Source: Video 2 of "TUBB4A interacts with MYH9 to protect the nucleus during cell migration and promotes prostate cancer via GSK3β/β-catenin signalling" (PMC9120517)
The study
The authors remove TUBB4A, a β-tubulin family member, from human prostate cancer cell lines by CRISPR/Cas9, and test what this does to the cells in culture and in mice.

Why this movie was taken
It is the knockout half of a pair of 2D random movement assays in PC3 cells; Video 1 is the scramble control. PC3 is an androgen-independent human prostate cancer line. The cells here are TUBB4A knockout; which knockout clone is not stated. Single panel, greyscale transmitted light, no fluorescent marker. The printed label reads 10x, Mono (the methods mention 20x). Cells were plated on a flat surface, collagen-coated according to the methods, and kept at 37 °C and 5% CO2. 49 frames, about 30 min apart; the printed clock runs from 00:00:47 to 24:00:39. No scale bar is visible in the frames.

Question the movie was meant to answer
How do PC3 cells without TUBB4A move on a flat surface over 24 h, compared with control cells filmed the same way?

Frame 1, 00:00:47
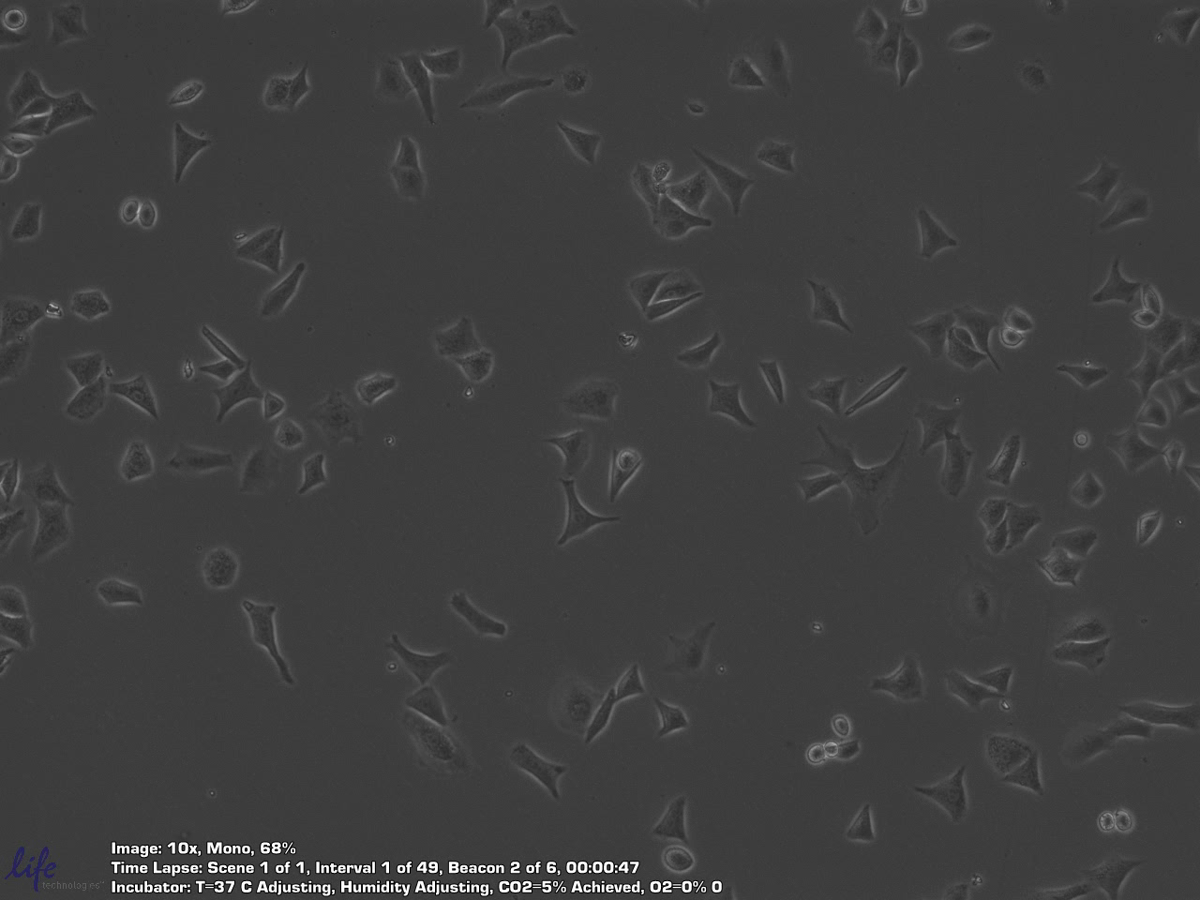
These PC3 cells must build their microtubules without TUBB4A, one of several β-tubulins that pair with α-tubulin, so the remaining isotypes presumably supply the polymer. In crawling cells generally, actin assembly pushes the front forward, integrin adhesions grip the collagen, and myosin II contraction pulls up the rear. Microtubules help choose the front, deliver membrane cargo and turn over adhesions, and they also build the mitotic spindle. The experiment asks whether losing this one isotype changes how the cells wander when no gradient or wound directs them.

The knockout cells have already attached and spread, so TUBB4A is not essential for adhesion or for basic shape. Most are spindle-shaped, triangular or polygonal with drawn-out corners, which fits anchored edges under contractile tension. They sit singly or in small loose clusters with plenty of free surface to explore. One very large cell extends several arms at once, as if without a single dominant front, and a few others are unusually broad and thin; PC3 cultures are variable, so this cannot be pinned on the knockout. Several refractile, rounded pairs are probably daughters of recent divisions, though loosely attached or dying cells can look similar. Speed and persistence cannot be judged from one frame.

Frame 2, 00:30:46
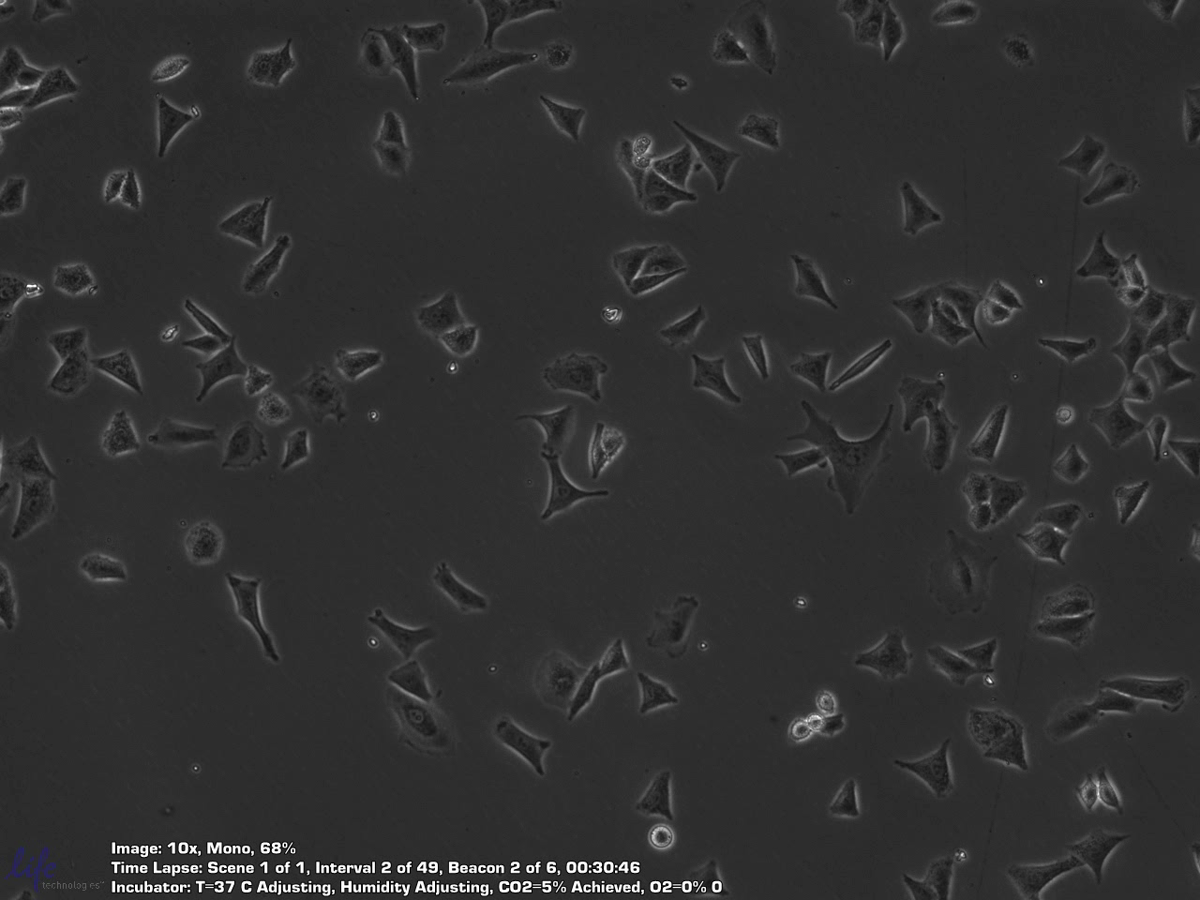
The clearest change is the end of cell division: several knockout cells are regaining adhesion after mitosis. Three refractile, rounded pairs have flattened into paired, pointed cells lying side by side within 30 minutes, which supports reading them as new daughters. In dividing cells generally, mitotic exit lowers the cortical tension that kept the cell round, so integrin adhesions and actin protrusion can spread it again. These cells therefore appear to complete division without TUBB4A, presumably with spindles built from other β-tubulins. Near the lower edge, an oval cell has become a bright sphere, perhaps entering mitosis, though detachment would look similar. The small refractile cluster has not spread, so those cells may be loosely attached or dying.

Most spread cells have changed little in position relative to their neighbours; the whole field shifted together, which is not migration. The giant cell keeps its competing arms and stays put. The sharper thin margins largely reflect better focus, so they do not show new spreading.

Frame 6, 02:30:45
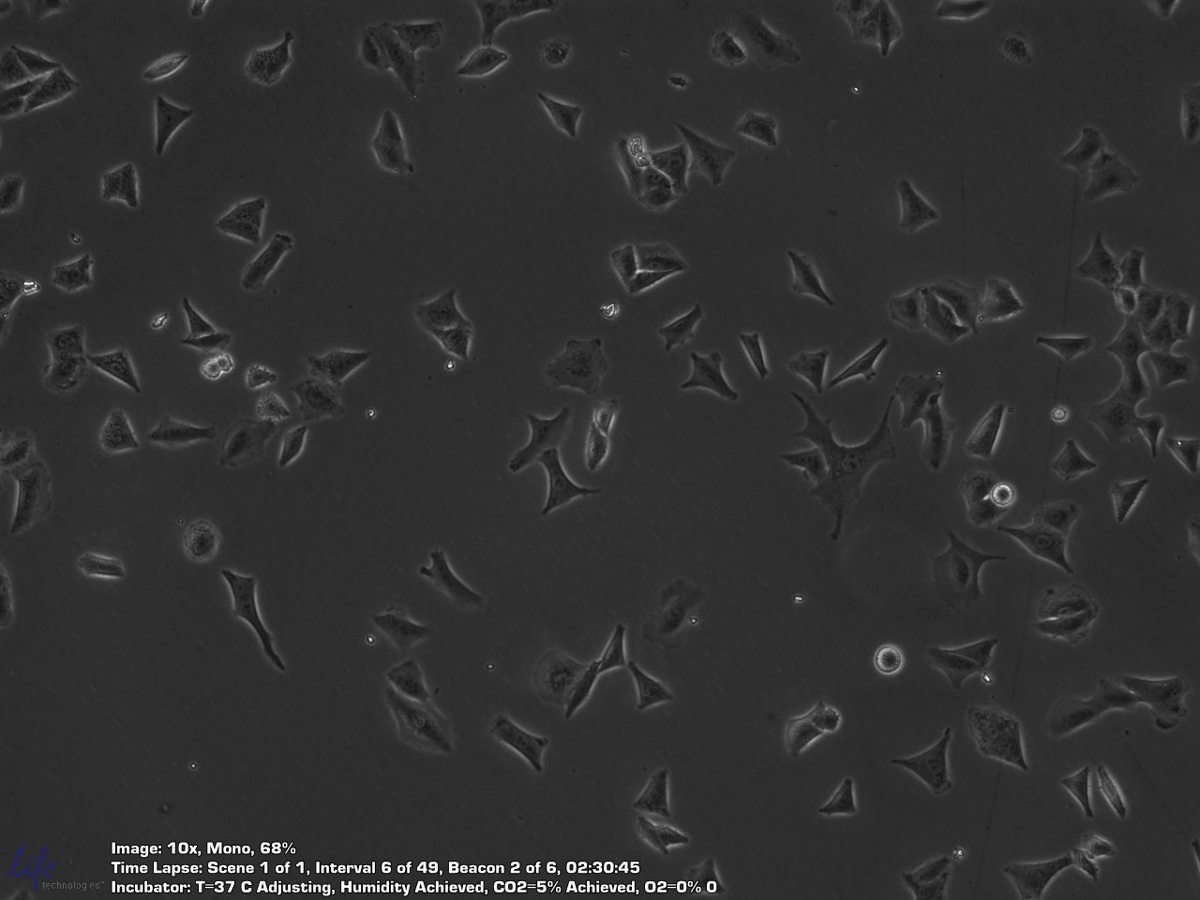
Division is again the busiest process, and these knockout cells pass through mitosis without an obvious delay. The sphere near the lower edge, oval at the start, became two cells by about 01:00 and its daughters have since flattened, so it was mitotic rather than detaching. Two other rounded cells have also split, one in the left-hand group and one at the lower right. A polygonal cell drew in its corners and is now a sphere, as is one clustered cell, probably both entering mitosis. Remaining tubulins therefore seem able to build working spindles, though chromosome segregation cannot be judged here. The small refractile cluster has spread after all, so my suggestion that it was dying looks wrong.

Migration is modest: most cells change shape more than position. The giant cell has lengthened its lower end into a narrow arm while the opposing arms persist, with little net travel. A broad, thin cell nearby has withdrawn part of its margin, leaving pointed extensions, probably at surviving adhesions.

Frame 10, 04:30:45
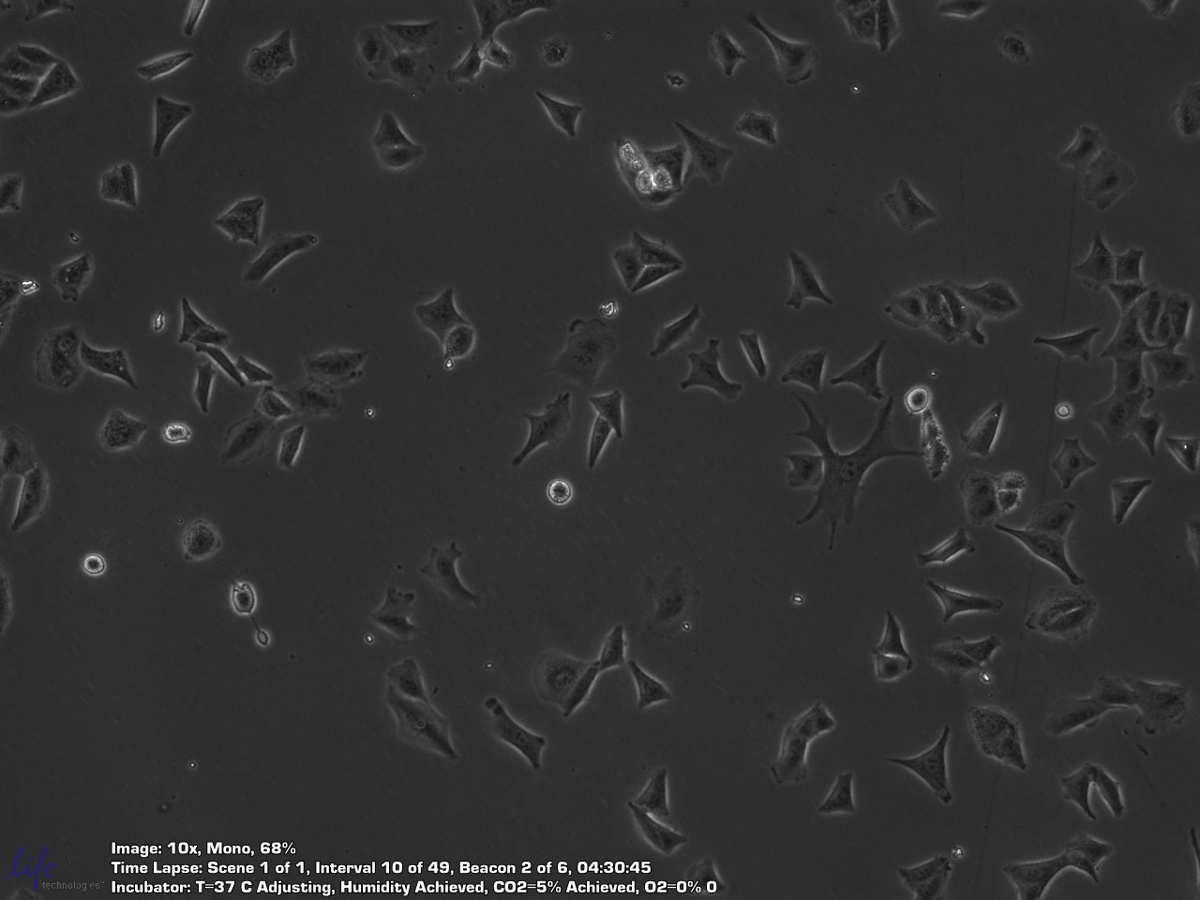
The knockout cells keep dividing, and the complete cycle from spread cell to spread daughters can now be followed. The broad, thin cell below the giant one was flat at 02:30, a sphere by 03:00 and two spreading daughters by 03:30, so its earlier margin withdrawal was probably early mitotic rounding rather than migration. The sphere at its lower left split by 03:00, while the one on its right stayed round until splitting at 04:00, so timing varies but none seems arrested. Others have just rounded, including a long-tailed cell whose body stays joined by a thin strand to a small knob, perhaps a retracting tail still anchored to collagen. Mitosis thus interrupts crawling, and separating daughters can mimic travel in cell tracks.

The giant cell has not divided. It extends an arm toward the space vacated by its rounded neighbour and adds a lower branch, yet its body barely moves, consistent with competing fronts. Most interphase cells also reshape more than they travel.

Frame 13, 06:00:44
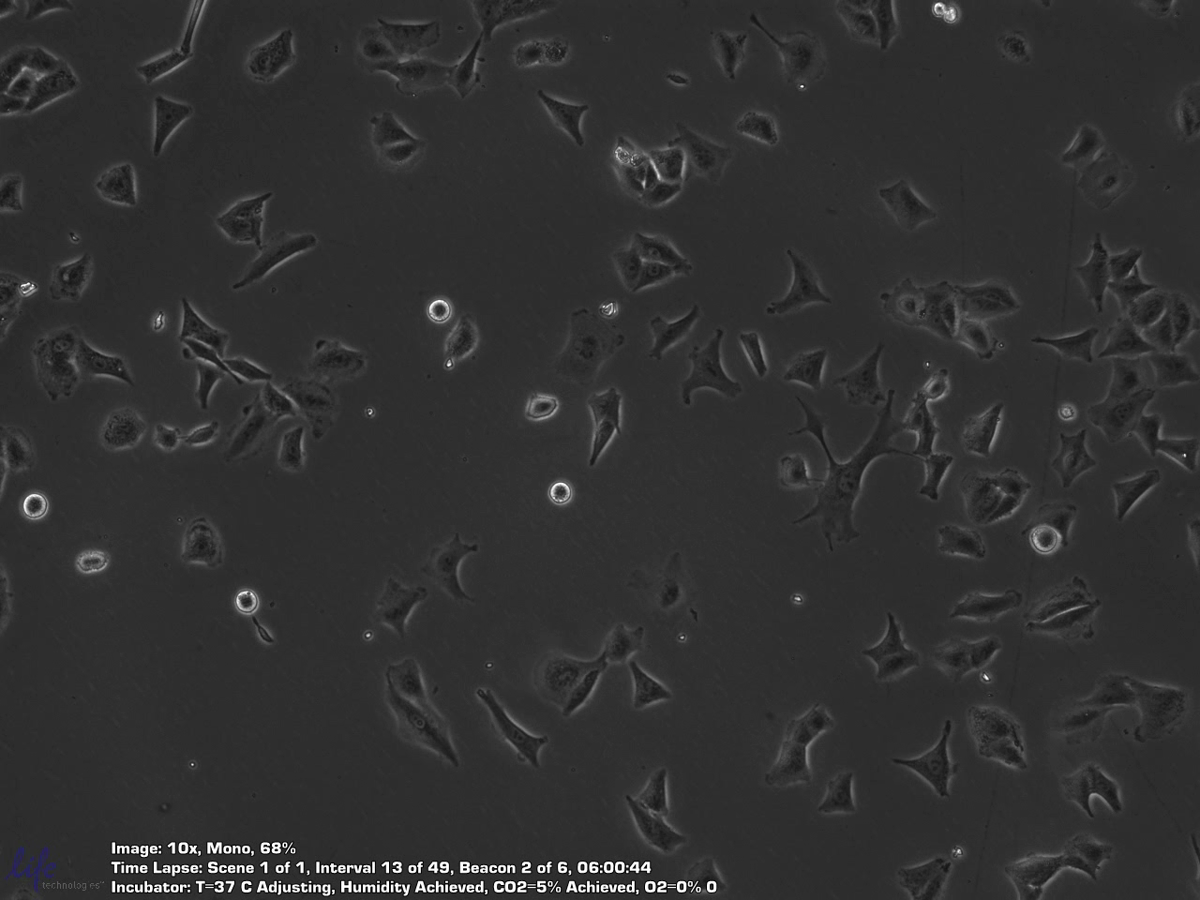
Mitotic turnover continues, and rounding can be fast: a bipolar cell to the right of the giant cell, still stretched between two long tips at 05:30, is a sphere by 06:00, so its cortex must have tightened as its adhesions let go within about half an hour. Three others have newly rounded, while the sphere beside the giant cell split by 05:00 and its daughters are already spreading. The far-left sphere is less clear: it had two lobes at 05:30, but at 06:00 a single oval outline holds two dark centres with no visible border, so its cleavage furrow may have regressed; two tightly pressed daughters could look similar. A central sphere has stayed undivided for at least 90 minutes, which is not yet evidence of arrest.

Near the top, a movement that could pass for migration follows division. A cell that was round from 03:00 split by 04:00-04:30, and one daughter then moved more than a cell width away, trailing a thin tether to its sister; the tether was gone by 06:00, when the daughter lay against a neighbour. The long-tailed cell is now spherical, but its knob has widened into a spindle rather than retracting, weakening my retracting-tail reading.

The giant cell broadens its lower end while keeping its other arms, so protrusion still yields little travel.

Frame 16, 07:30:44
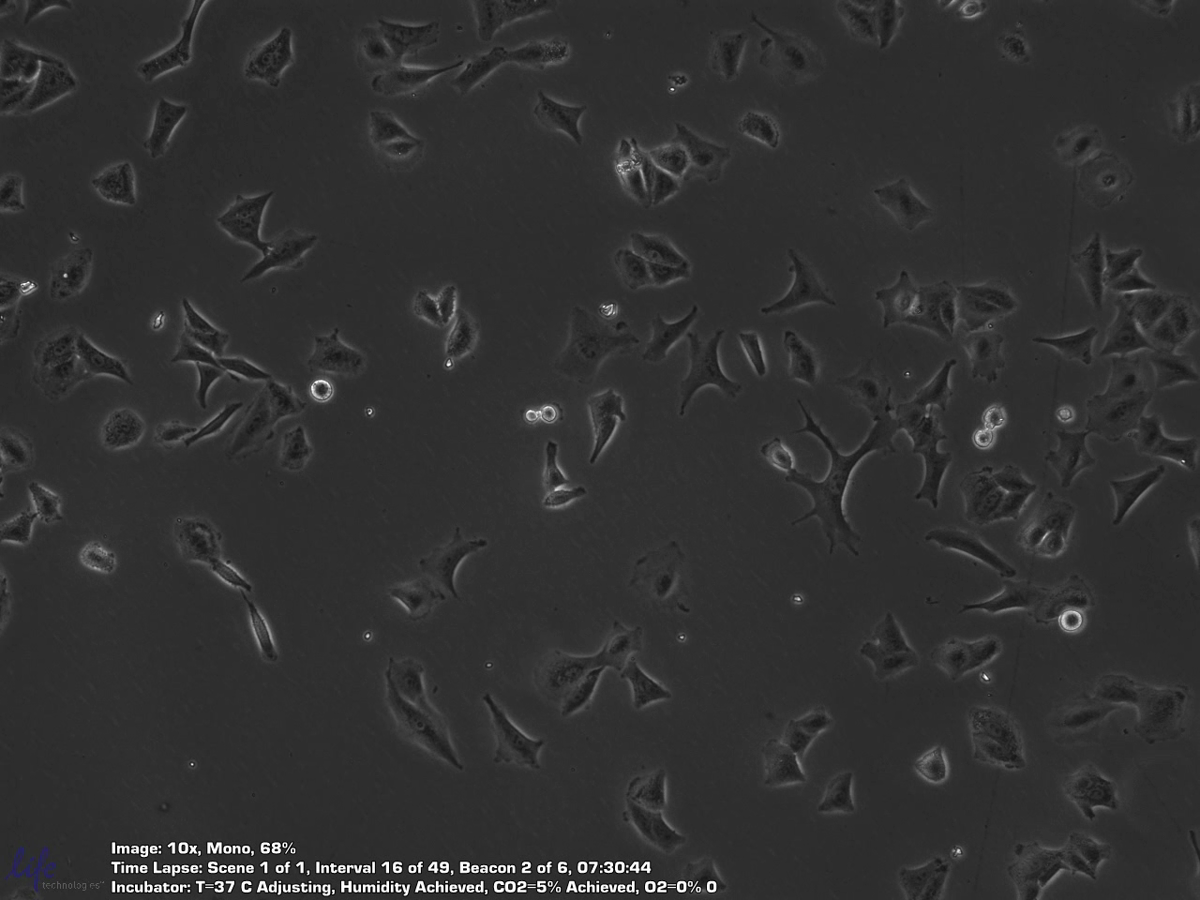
These knockout cells pass through mitosis in near-parallel waves. Both central spheres split by 06:30, ruling out arrest in the one I watched, and the sphere right of the giant cell split then too. By 07:30 all these daughters had largely flattened. The oval cell between the central spheres was fully round by 06:30 and in two by 07:30. Entry remains abrupt: a star-shaped cell near the lower right pulled in its long points within half an hour, probably as cortical tension rose and adhesions released. The far-left cell still looks single as it slowly respreads, which keeps a failed cleavage possible.

The long-tailed cell split by 06:30 and is now two spindles in line. It apparently divided along its anchored tail, with one daughter reoccupying the knob, so that knob was likely a retained adhesion site guiding respreading; in other cultured cells, daughters respread along retraction fibres into the mother's old footprint (PMC7614879). Such displacement is not crawling.

At the top, the daughter that had moved away stretched back and touched its sister's side again by 07:00, so that separation was brief. The giant cell's lower end narrowed into fine branches, but its body still barely moved.

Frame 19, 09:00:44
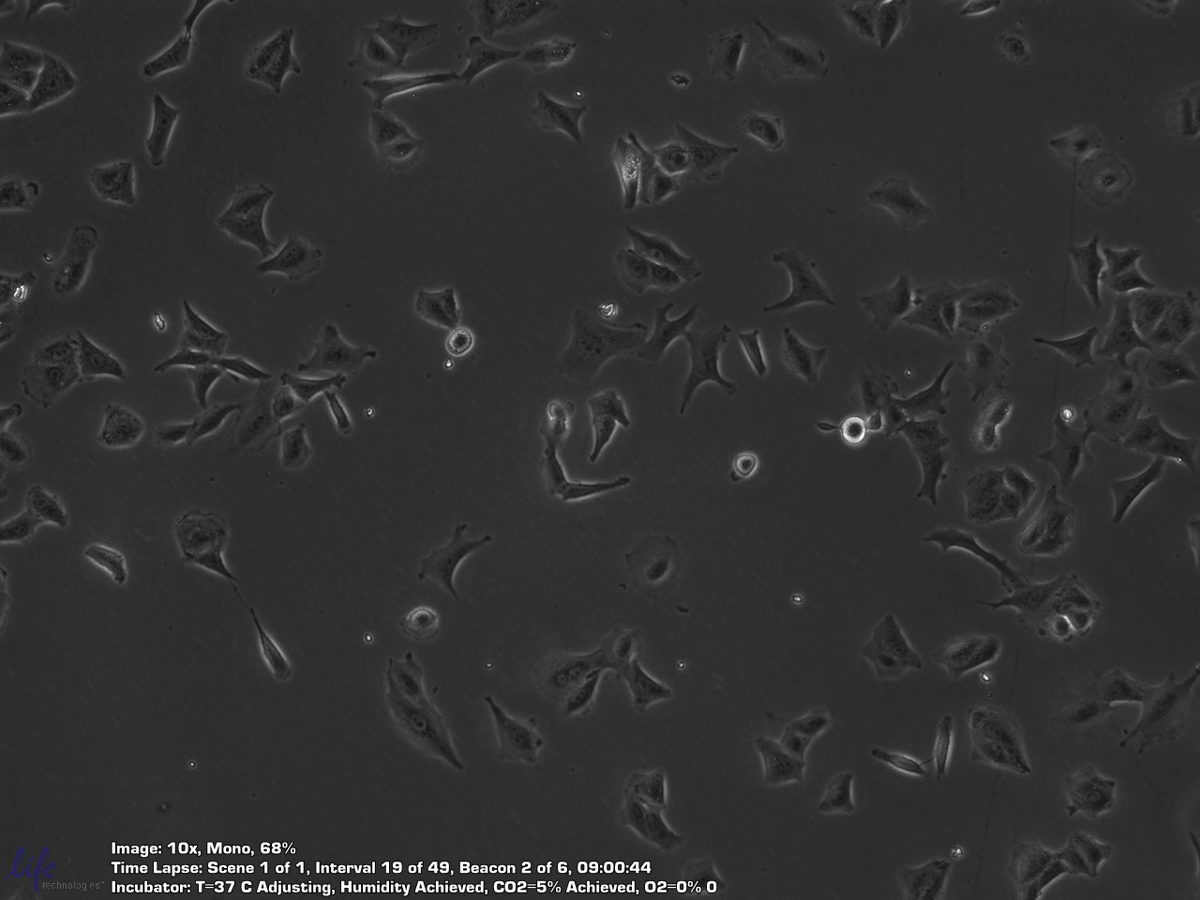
The giant knockout cell has abandoned its stalemate and rounded up. It was still fully spread at 08:00, but by 08:30 its body had narrowed and its lower branches were withdrawing while two upper arms held. By 09:00 it is a bright sphere strung between remnants of those arms, so its body shifted toward the anchors that lasted longest. Mitotic entry is likely, with cortical contraction outpacing adhesion, but stress or detachment could look the same; division would settle it. The fine lower branches I described at 07:30 may have been early retraction. Its small neighbour also rounded, slightly farther away, perhaps freed by the lost contact.

The left-hand and lower-right spheres each split by 08:30. A lower-right cell went from angular to bilobed to slender daughters within an hour, and these remain joined by a strand. The long-tailed cell's daughters moved apart along a thinning thread, suggesting post-mitotic migration now adds to division-driven displacement.

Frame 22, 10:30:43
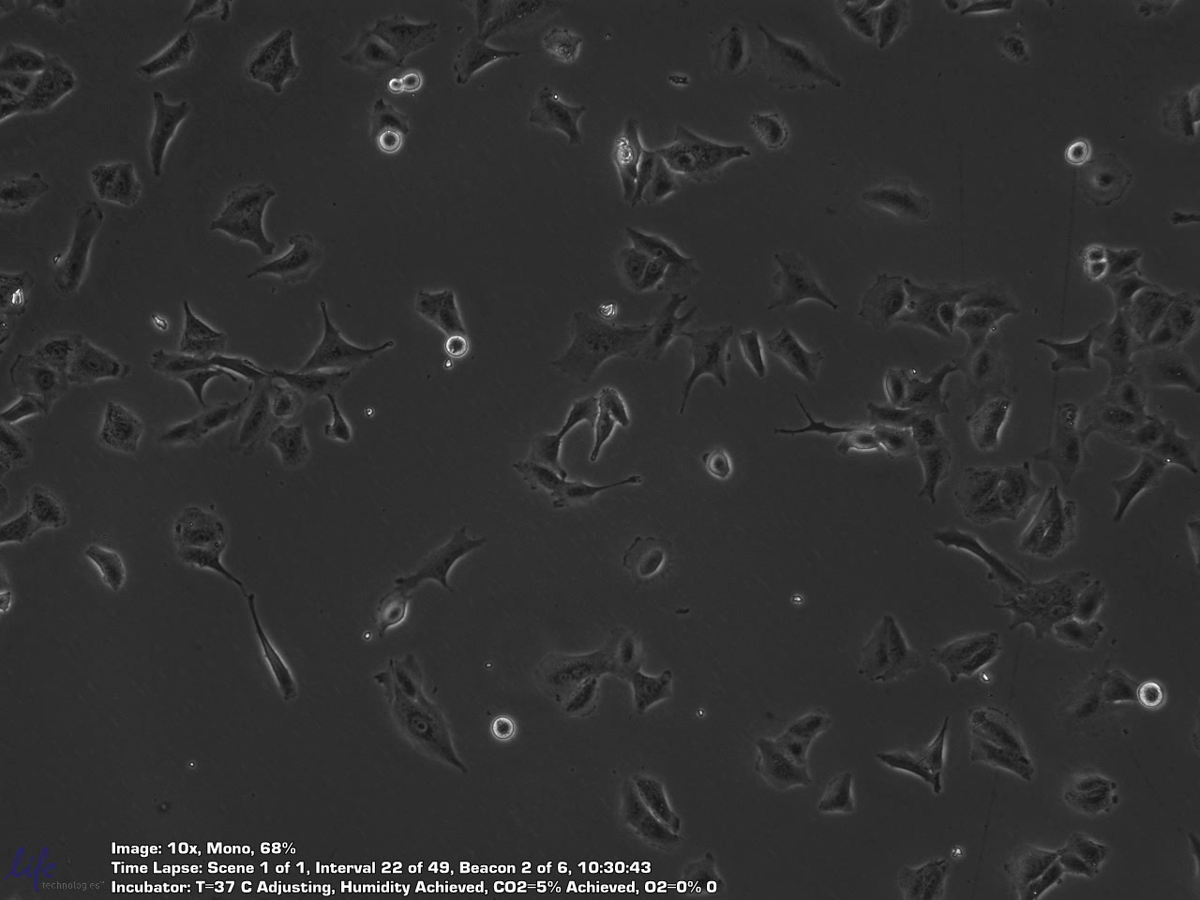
The giant knockout cell very probably divided, supporting mitosis over detachment. By 09:30 a flattened cell lay along its former left arm beside a smaller sphere, which itself flattened only by 10:30. Such unequal timing fits one daughter respreading along a retained anchor while the other had to rebuild adhesions, though crowding hides the final daughter count. The left cell now pushes out a long forked process, so its polarity recovers quickly. The giant's small neighbour drifted slightly farther away and is flattening with no visible split, so its rounding was probably lost grip rather than mitosis.

Division remains quick elsewhere: a stretched spindle near the top and a cell at upper right each went from spread at 09:00 to sphere at 09:30 to pair at 10:00. Several others have newly rounded, while a sphere left of centre has stayed undivided for at least 90 minutes. The long-tailed cell's lower daughter keeps crawling outward, more than a rounded cell's width since 07:30, while its trailing tail thickens back toward its sister; only a short, very fine strand still joins them.

